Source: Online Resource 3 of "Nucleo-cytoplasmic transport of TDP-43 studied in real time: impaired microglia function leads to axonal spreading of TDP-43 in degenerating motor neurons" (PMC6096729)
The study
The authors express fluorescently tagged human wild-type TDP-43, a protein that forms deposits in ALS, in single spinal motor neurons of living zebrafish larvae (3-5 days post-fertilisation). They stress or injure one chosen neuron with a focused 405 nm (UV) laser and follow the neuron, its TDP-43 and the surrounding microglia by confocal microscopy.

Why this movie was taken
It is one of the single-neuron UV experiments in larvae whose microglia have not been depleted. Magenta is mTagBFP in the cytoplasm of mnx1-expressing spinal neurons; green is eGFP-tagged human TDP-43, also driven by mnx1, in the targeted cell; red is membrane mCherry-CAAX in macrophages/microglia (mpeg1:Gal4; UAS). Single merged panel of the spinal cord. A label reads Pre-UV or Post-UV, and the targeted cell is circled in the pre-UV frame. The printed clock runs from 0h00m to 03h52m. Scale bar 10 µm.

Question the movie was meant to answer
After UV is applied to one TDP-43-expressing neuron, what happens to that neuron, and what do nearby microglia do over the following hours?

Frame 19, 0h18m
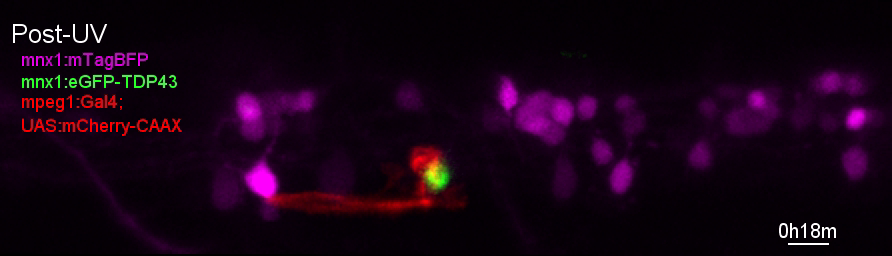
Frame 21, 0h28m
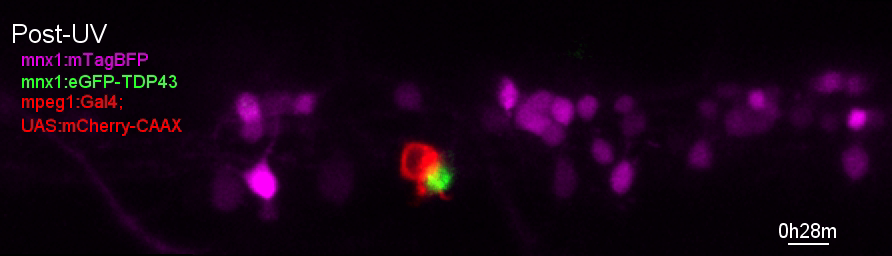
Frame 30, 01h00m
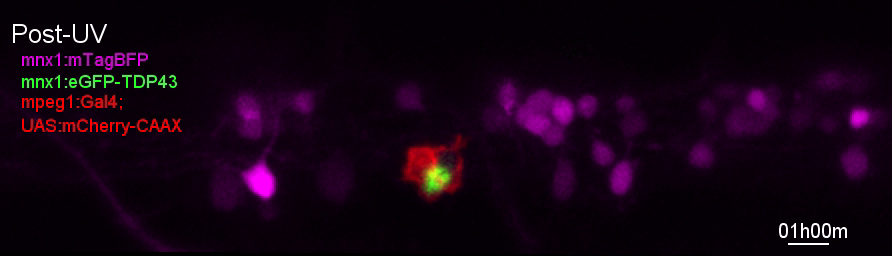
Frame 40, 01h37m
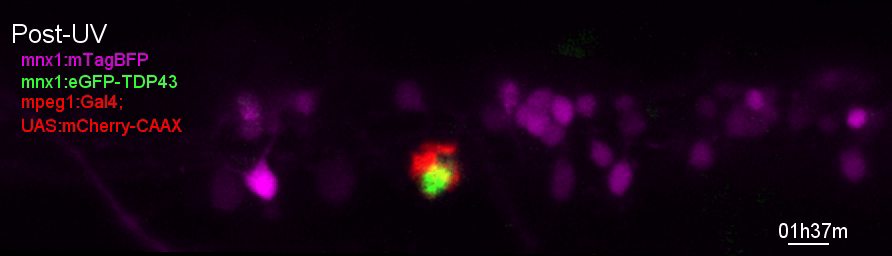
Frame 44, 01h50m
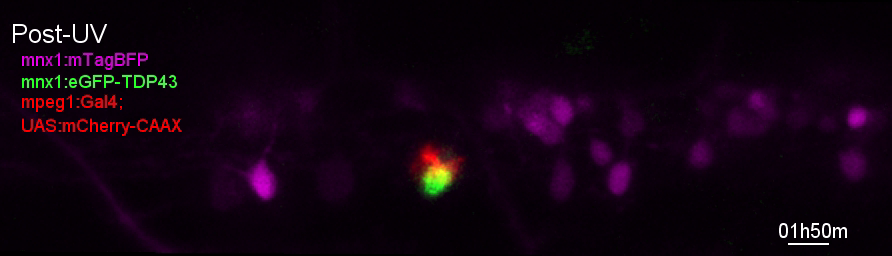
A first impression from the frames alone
The microglion wraps the neuron for over two hours, then is lost from view while the soma and its TDP-43 remain. Frames: mCherry-CAAX contacts the target from about 0h18m, nearly surrounds it by 01h00m and is almost gone by 03h01m. The eGFP-TDP-43 body stays single, of similar size and in the same place to 03h52m, and the soma keeps mTagBFP. Established: microglia usually clear ablated neurons, but many phagocytic cups abort. Inference: the cell may have released a living or sublethally stressed neuron, nibbled parts of it, or only shielded it. Such a long non-lethal wrap is not explained by the background.

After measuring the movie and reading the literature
Microglion embraces a stressed neuron, then leaves it
After a UV hit, a microglial cell stays pressed around one fish motor neuron for over two and a half hours and then disappears from view, leaving the neuron in place and apparently alive, as the authors' own text and movie legend largely say.

In this one movie (n = 1 neuron) there is no death reporter, z-stack or imaging after 3h52m, so survival is inferred. What is seen is clear. A microglial process arrives at 14 min and a red body is pressed against the UV-hit motor neuron at 18 min. From 32 to 92 min red membrane surrounds the TDP-43 body on all sides in projection, and contact ends at about 3h11m. The green body stays single and within about a micron of the same spot to 3h52m.

Three corrections to the first reading are needed. First, the soma does not simply keep mTagBFP: the beam removes most of it, and it rises 3.8-fold by 97 min, while none of 30 neighbouring soma positions rises more than 1.5-fold. This suggests a living cell, but new synthesis, diffusion from neurites and reversible bleaching are not separated, and the rise starts before contact. Second, green jumps at frames 39 and 59 are gain or display steps. Third, the microglion is not seen to walk away. It rounds up and fades in place between 2h42m and 3h20m, with nothing leaving sideways, a second mpeg1 cell bright, and neighbouring neurons unchanged in brightness and sharpness. Departure in depth is likely; death of the microglion is possible.

Contrast cases differ. In Online Resource 2 the microglion engulfs the neuron by 2h00m. Without microglia, dying neurons lose mTagBFP by about 1h44m. Against over-reading, Fig. 4 still shows mTagBFP at 1h12m in a doomed neuron, and blue in Online Resource 4 wobbles upward before collapse. Sublethal stress with non-productive contact remains the best reading, at about 0.8.

Nothing here separates shielding from an aborted meal. The dark-centred ring beside the TDP-43 could be the microglial soma or a phagosome; no labelled neuron was found at that site, so the legend's 'nearby cell' is neither confirmed nor excluded.

The paper already reports the finding: contact without phagocytosis in 3 of 7 neurons, citing this movie, a transient interaction after sublethal stress, and a legend stating that the neuron did not die and the microglion left. The Fig. 8 scheme omits this outcome. Nearest earlier work opened is the same group's 2015 study, with sublethal dosing, long stays at killed neurons and passing microglia; protective wrapping of stressed axons is known in mouse slices. What is left is quantitative detail from one cell. Interest is low.

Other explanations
(a) The neuron is doomed but dies after filming: about 0.12. For: filming ends at 3h52m, and microglia stayed 251 min on average at killed neurons in the earlier study. Against: sustained blue in an unchanged soma, and loss of the microglion first.

(b) Neuron inside a sealed phagosome: about 0.03. Against: the red membrane vanishes while the green body and elongated BFP soma stay put.

(c) The microglion was also eating a neighbour, as the legend says: about 0.2 as a contributor, not exclusive. For: a ring with a dark interior about 5-6 um wide sits beside the TDP-43. Against: no mnx1-labelled cell is there, since blue at the ring site is close to adjacent background before contact (14.4 versus 12.3, frame 14) and during it (about 17 versus 14), and green is about zero. An unlabelled cell, or simply the microglial soma, remains possible.

(d) Loss of red as an artefact: under 0.1. Refocusing and channel failure are disfavoured by stable neighbours and the bright second cell; bleaching by the speed. Departure in depth is about 0.7, death of the microglion about 0.2; neither is seen directly.

(e) Nibbling: no detached green piece is visible; not testable at this resolution.

(f) Neuroprotective shielding: not testable without a microglia-free sublethal control.

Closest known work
Nearest is PMC6096729 (source; passages opened): same movie, same conclusion. Left over: timings, projected coverage, BFP recovery, and the in-place loss.

PMC4553390 (Morsch 2015; passages opened): same lab and UV method. Lower power stresses without killing. Microglia engulf killed neurons in 27 min on average, stay rounded about 86 min, leave at about 251 min, and other microglia pass by. Approach, rounding, long stay and passers-by match; those targets were dead and cleared.

PMC4916329 (Kato 2016; passages opened): in mouse slices microglial processes wrap over-stimulated axons and viability is kept. Same idea; differs in being axonal, ex vivo and backed by a blocking test.

Search entries only, not opened: PMC4595283 and PMC6158363 (non-phagocytic microglial contact after brain trauma); PMC6161320 (living tau neurons are phagocytosed, the opposite outcome).

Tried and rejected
TDP-43 leaking into cytoplasm during contact: the green rise up-right of the nucleus comes mainly at the gain/display steps at frames 39 and 59, so dropped. Sealed phagosome: rejected. Red loss by bleaching or refocusing of the field: rejected. Sideways departure of the first cell: no red found leaving. BFP rise as bleed-through from green: rejected, since blue rises while green is flat or falling. BFP rise as a global gain change: rejected, 0 of 30 neighbour positions above 1.5-fold; a small contribution from focus remains possible because 3 of 30 rose slightly. A BFP-labelled neighbour as phagocytic cargo: none found at the ring site. BFP in Online Resource 4 as a clean dead control: not usable because of drift and rescaling, and partly contrary.

